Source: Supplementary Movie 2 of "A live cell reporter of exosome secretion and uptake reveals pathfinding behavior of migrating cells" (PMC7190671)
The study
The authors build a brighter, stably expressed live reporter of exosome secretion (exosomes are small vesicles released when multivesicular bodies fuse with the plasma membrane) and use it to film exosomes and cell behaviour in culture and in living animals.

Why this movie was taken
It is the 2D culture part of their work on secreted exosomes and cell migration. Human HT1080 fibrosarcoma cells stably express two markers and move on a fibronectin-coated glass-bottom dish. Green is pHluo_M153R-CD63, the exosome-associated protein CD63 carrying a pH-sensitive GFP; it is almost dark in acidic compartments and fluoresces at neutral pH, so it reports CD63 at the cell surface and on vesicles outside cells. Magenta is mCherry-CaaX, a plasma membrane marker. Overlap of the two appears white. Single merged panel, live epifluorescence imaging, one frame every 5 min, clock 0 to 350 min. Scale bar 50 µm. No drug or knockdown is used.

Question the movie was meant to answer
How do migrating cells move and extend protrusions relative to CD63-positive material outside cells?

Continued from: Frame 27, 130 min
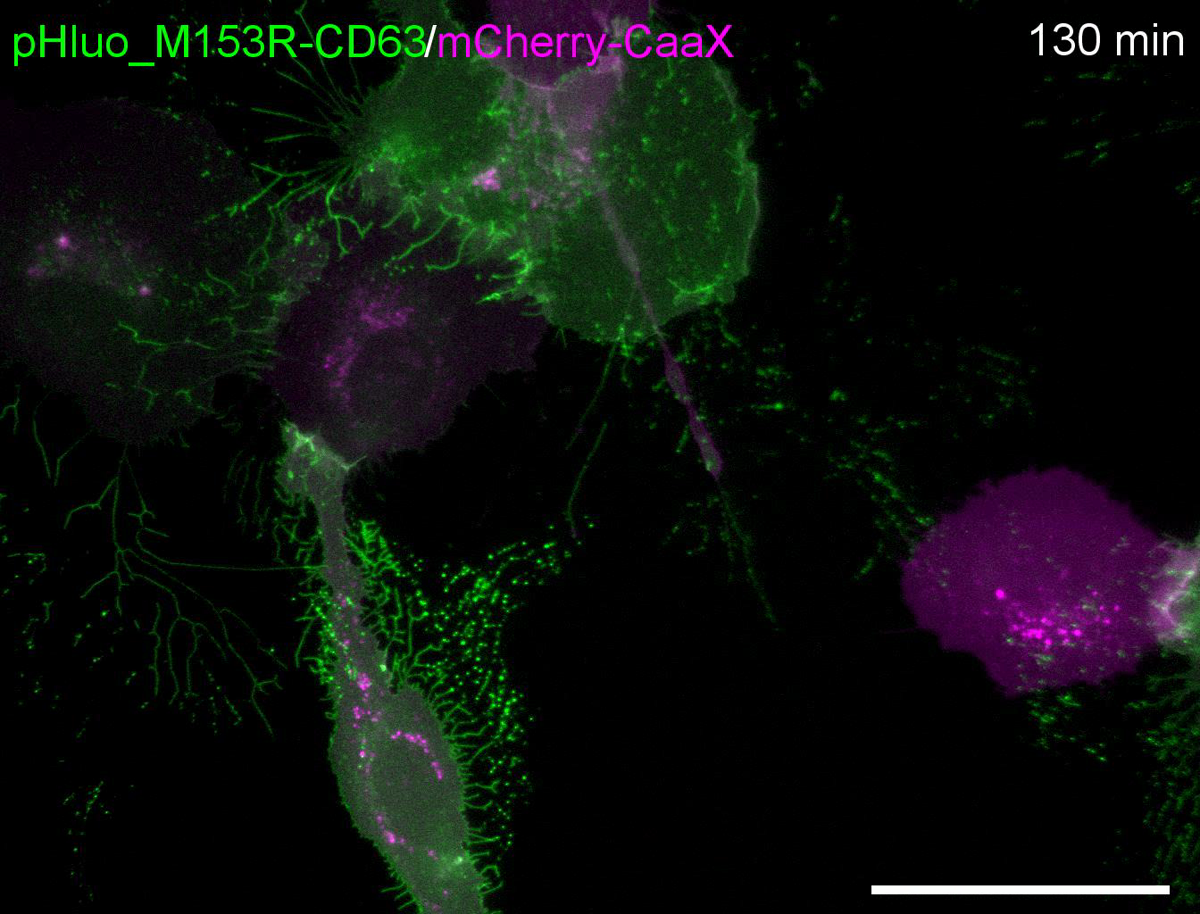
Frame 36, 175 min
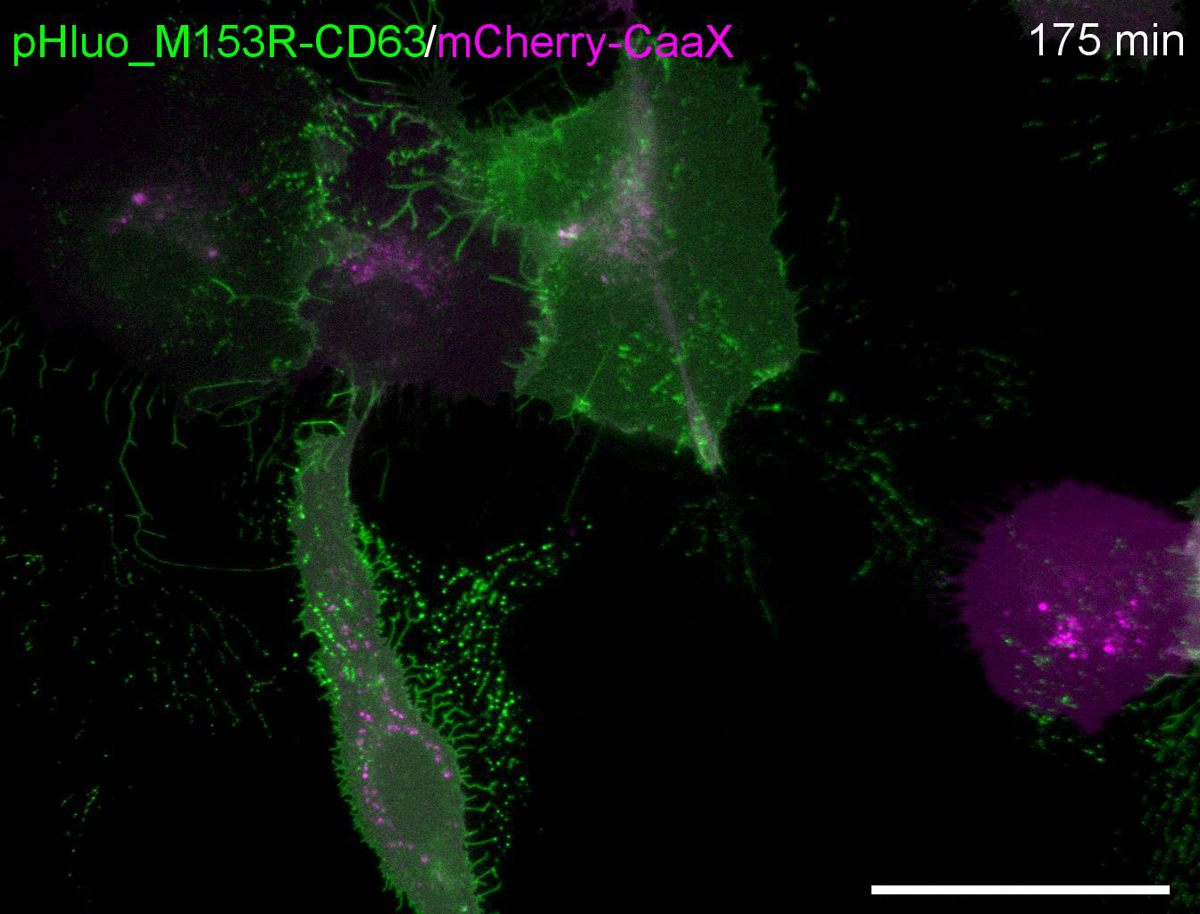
The upper CD63-rich cell gives the clearest sign yet of guided movement. Its front advances about 25 µm along the central cell's process, tapering to a point at the anchored tip, while its rear withdraws into branching fibres. It may be following a living neighbour's membrane rather than exosomes. Freshly covered CD63 puncta and the straight fibre remain in place beneath its front. Rows of puncta it covered earlier are harder to follow, although its own surface signal could hide them.

Most of the far-left cell's retraction-fibre fan breaks up, largely between 130 and 155 min, leaving rows of CD63 puncta along many former branches. Tube pearling or rupture could explain this, so punctate trails need not originate as exosomes. The main surviving strand curves smoothly across to the elongated cell's flank, so a second cell probably helps hold it. The far-left cell itself shifts roughly 14 µm toward its neighbours.

The dim cell spreads into fibre-marked ground the upper cell vacates, withdrawing its opposite edge. The elongated cell's neck widens again after 145 min, probably as tension eases and cytoplasm refills it. The rightmost cell retreats another 10 µm or so from its punctate streak, so marked ground still does not dictate direction for every cell.

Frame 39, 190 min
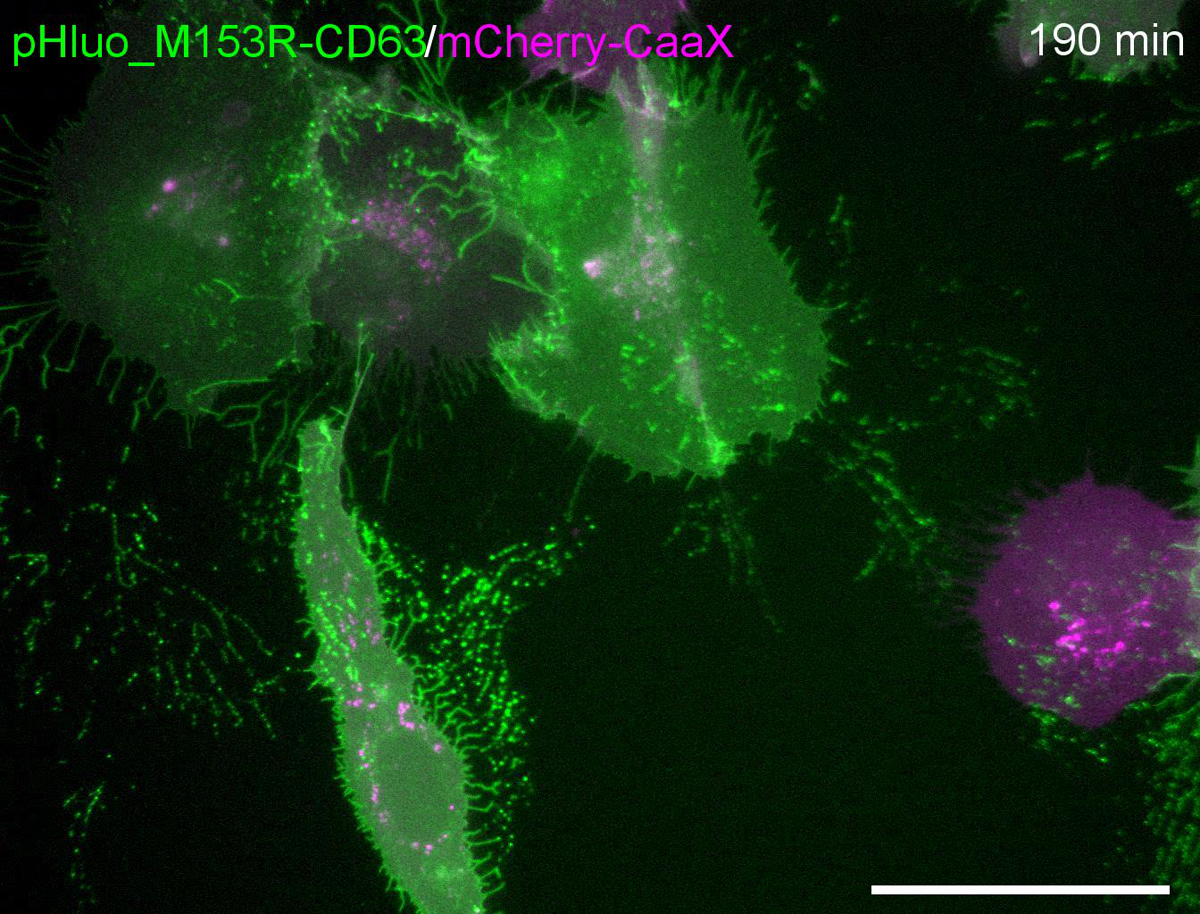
The upper CD63-rich cell pauses at the anchored tip and spreads sideways instead of continuing at once along the trail the central cell's process left beyond it. Its pointed front broadens, the far margin gains about 5 µm onto sparsely marked ground, and the opposite corner pushes out and ruffles. Its probable endolysosomes shift about 6 µm forward, suggesting the cell body is catching up. The process itself may have been the stronger guide, but a pause this short cannot exclude the trail. Puncta persist beneath its front, but the covered part of the straight fibre kinks and is lost from view, while the exposed part holds; the crossing cell may be tearing it.

The elongated cell loses its broad contact with the dim cell, its neck thinning to a thread by 185 min. The far-left and dim cells withdraw edges by about 6-8 µm, exposing new retraction fibres. The old fan's last long strand snaps by 180 min: beads lie at its former start and a short stub recoils onto the elongated cell, as expected of a stretched tether. Background brightens by 190 min, so the stronger pHluorin does not indicate a secretion burst.

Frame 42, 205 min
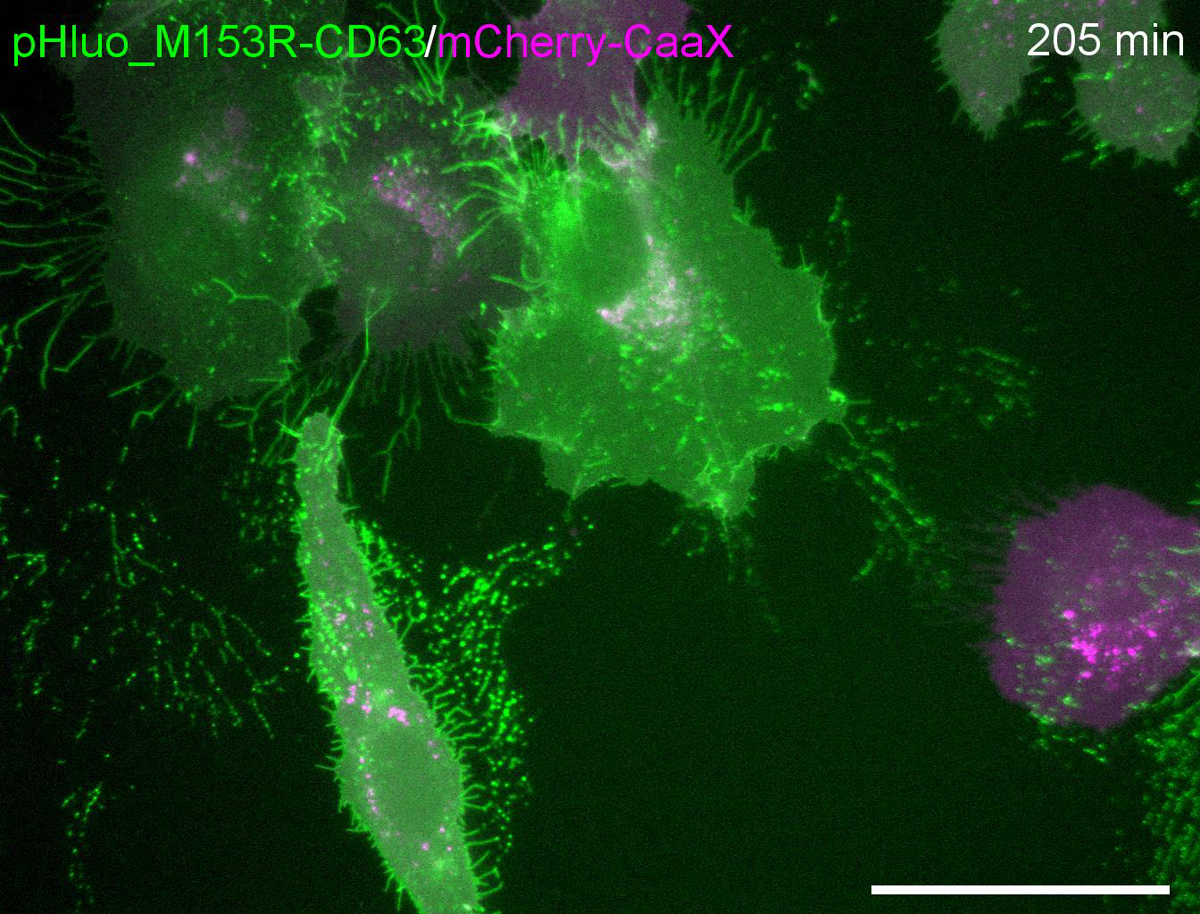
The central cell's anchored process finally lets go, yet the upper CD63-rich cell keeps advancing. At least 15 µm of the process recoils by 195 min and withdrawal continues more slowly, probably as stored tension gives way to cytoplasmic flow. A thin CD63-positive line remains toward the old tip. The body it leads back to, probably the central cell's, spreads over or under the upper cell's rear.

The upper cell moves about 9 µm past that tip, partly covering the trail the process left earlier. Its new corners meet this trail, the exposed straight fibre and the beaded streak toward the rightmost cell. CD63-bearing membrane may offer footholds, but lamella also fills sparsely marked ground. Its endolysosomes shift about 8 µm forward and rear fibres lengthen, consistent with whole-cell translocation.

At upper right, an entering cell advances roughly 14 µm over older puncta, showing reuse of marked ground. The far-left cell withdraws its outer edge about 9 µm, drawing out long retraction fibres.

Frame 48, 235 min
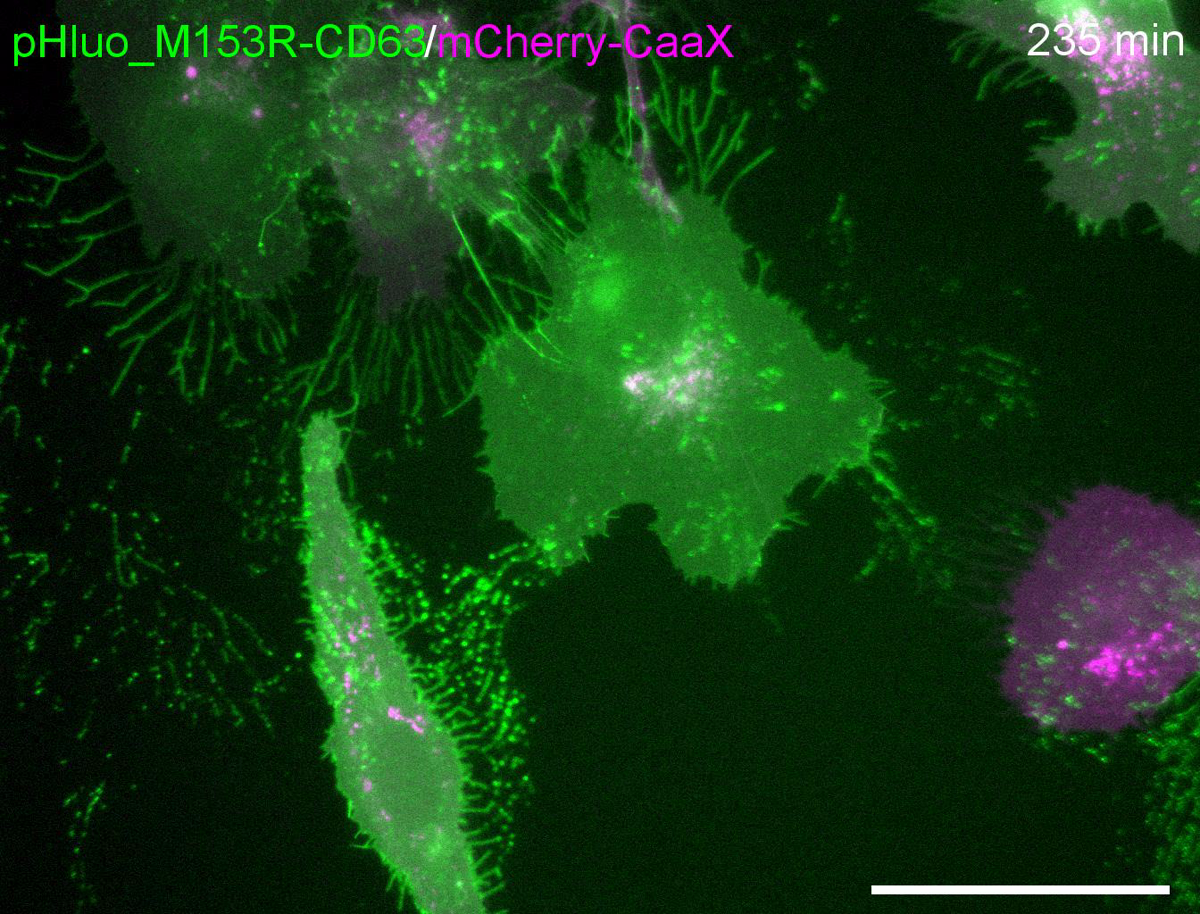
The upper CD63-rich cell now gives the best support yet for footholds on CD63-marked ground. Its front splits into lobes: one follows the exposed straight fibre about 12 µm onto the end of the punctate patch beside the elongated cell, reaching it around 215-225 min; another advances about 12 µm over the trail left by the central cell's process; and a corner advances about 7 µm onto the beaded streak toward the rightmost cell. Between the first two, the margin over nearly bare ground lags as a notch. Deposits may strengthen local adhesion, but the cell's own protrusive pattern could coincide with them. Its endolysosomes follow by about 12 µm.

The central cell instead withdraws out of view, stretching a thin tail whose tip remains held at the upper cell's rear.

The dim cell pulls away from its neighbours and extends a lobe into the vacated, fibre-marked space. Fibres between it and the upper cell tighten; one reaching the elongated cell straightens, then snaps by 220 min, leaving a stub. The far-left cell's lower edge retracts about 15 µm, exposing branched retraction fibres.

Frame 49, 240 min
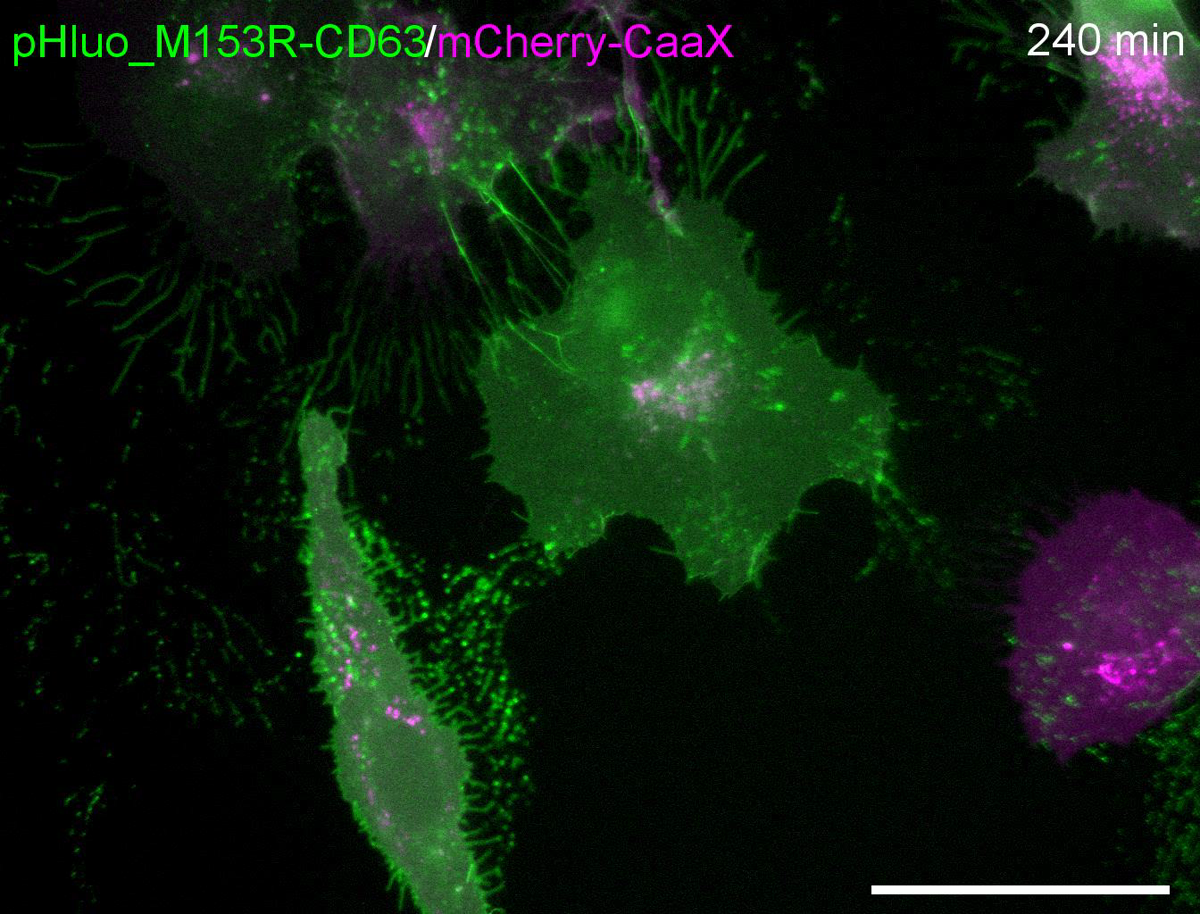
The dim cell is contracting, turning its contacts with neighbours into tethers. Its new lobe withdraws roughly 8 µm, leaving faint fibres that carry mCherry-CaaX but little CD63, so that protrusion did not consolidate despite entering fibre-marked ground. A gap opens beside the far-left cell, and the hazy connection to the upper CD63-rich cell resolves into straight fibres converging on the dim cell, as expected of membrane under tension. The central cell's tail also narrows and beads but stays held at its tip.

The upper cell mostly pauses. Its two front lobes narrow and the notch between them widens, leaving short fibres, while the tips of both lobes hold or gain slightly and the corner on the beaded streak gains about 2 µm. This fits firmer hold at marked ground, but does not prove it.

The upper-right cell's flank pulls in by up to about 20 µm, exposing branched fibres. The rightmost cell, which had been leaving marked ground, pushes a corner about 5 µm onto puncta below it. Overall dimming is again not CD63 loss.

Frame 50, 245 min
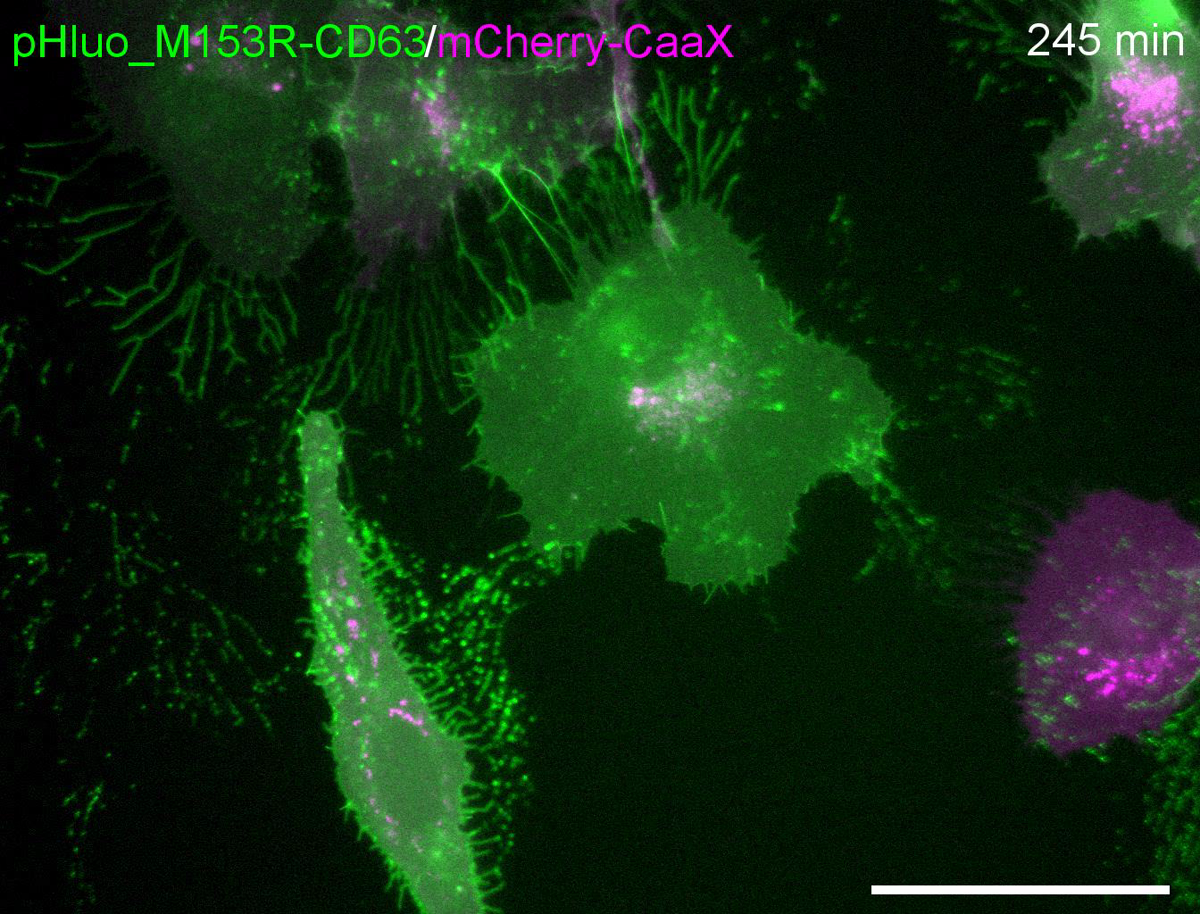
The upper CD63-rich cell is releasing its rear while its front holds. The rear corner beside the central cell's tail collapses by roughly 12 µm, uncovering a row of nearly parallel CD63-positive fibres. This is probably actomyosin contraction breaking adhesions and drawing surface membrane into retraction fibres, so the cell leaves another marked strip. The tail's tip moves only about 2 µm, so its hold does not depend on that corner.

Contacts with the dim cell sort by load: two fibres stay straight, while a formerly taut one beside them kinks. The branched fibre lying across the upper cell's margin disappears, perhaps collapsing onto the cell surface or detaching.

At the front, the lower lobe squares off and widens about 3 µm on each side over sparsely marked ground, while the lobe on the punctate patch narrows with its tip in place. Marked ground may help anchor tips, but it does not determine where lamella spreads. Background rises too, so brighter CD63 is not evidence of secretion.

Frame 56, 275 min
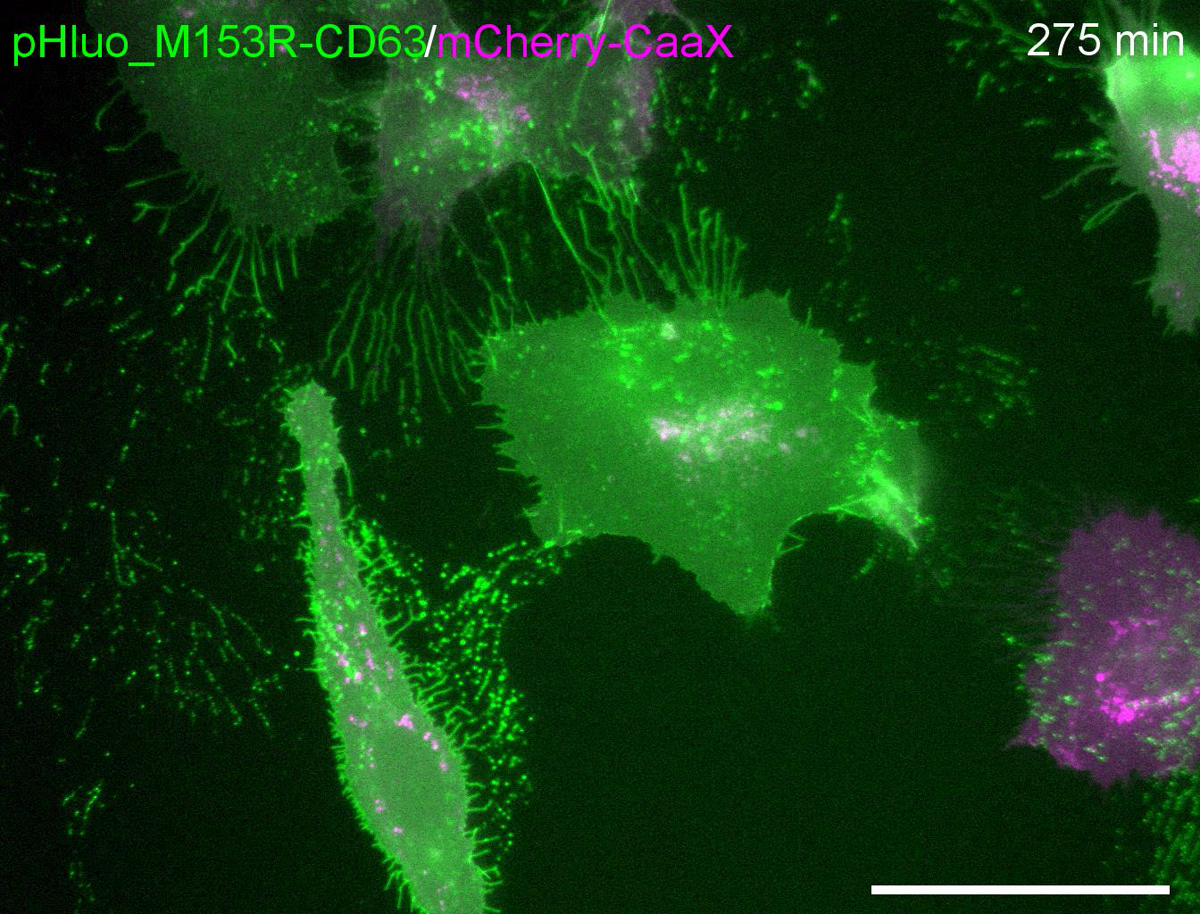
The upper CD63-rich cell completes another cycle of rear release, and the central cell's tail proves to have been stuck to it rather than to the dish. Its rear retracts about 15 µm, lengthening the comb of CD63-positive fibres, and the tail tip rides with it; the tail thins and mostly breaks around 265-270 min, leaving a small CD63- and mCherry-CaaX-positive remnant on or in the upper cell. Membrane can therefore pass between living cells without exosome release, though uptake is unproven.

Behind the cell, many of the old puncta it crossed after 60 min fail to reappear on the ground it vacates, which now carries its own fibres and their fragments. It may have internalised, carried off or broken up those deposits.

At the front, the bare-ground notch fills largely by 250 min, weakening my foothold argument, while the lower lobe tapers about 4-5 µm further over the faint trail of the central cell's process without passing its end. The corner on the beaded streak gains about 6 µm but ruffles repeatedly; its blurred, CD63-bright edge is probably lifted, folded membrane rather than secretion. Endolysosomes follow by about 7 µm.

The far-left cell's outer fibres break into rows of puncta, again showing that retraction fibres can produce such deposits. The upper-right cell extends a lobe about 15 µm over sparsely marked ground.

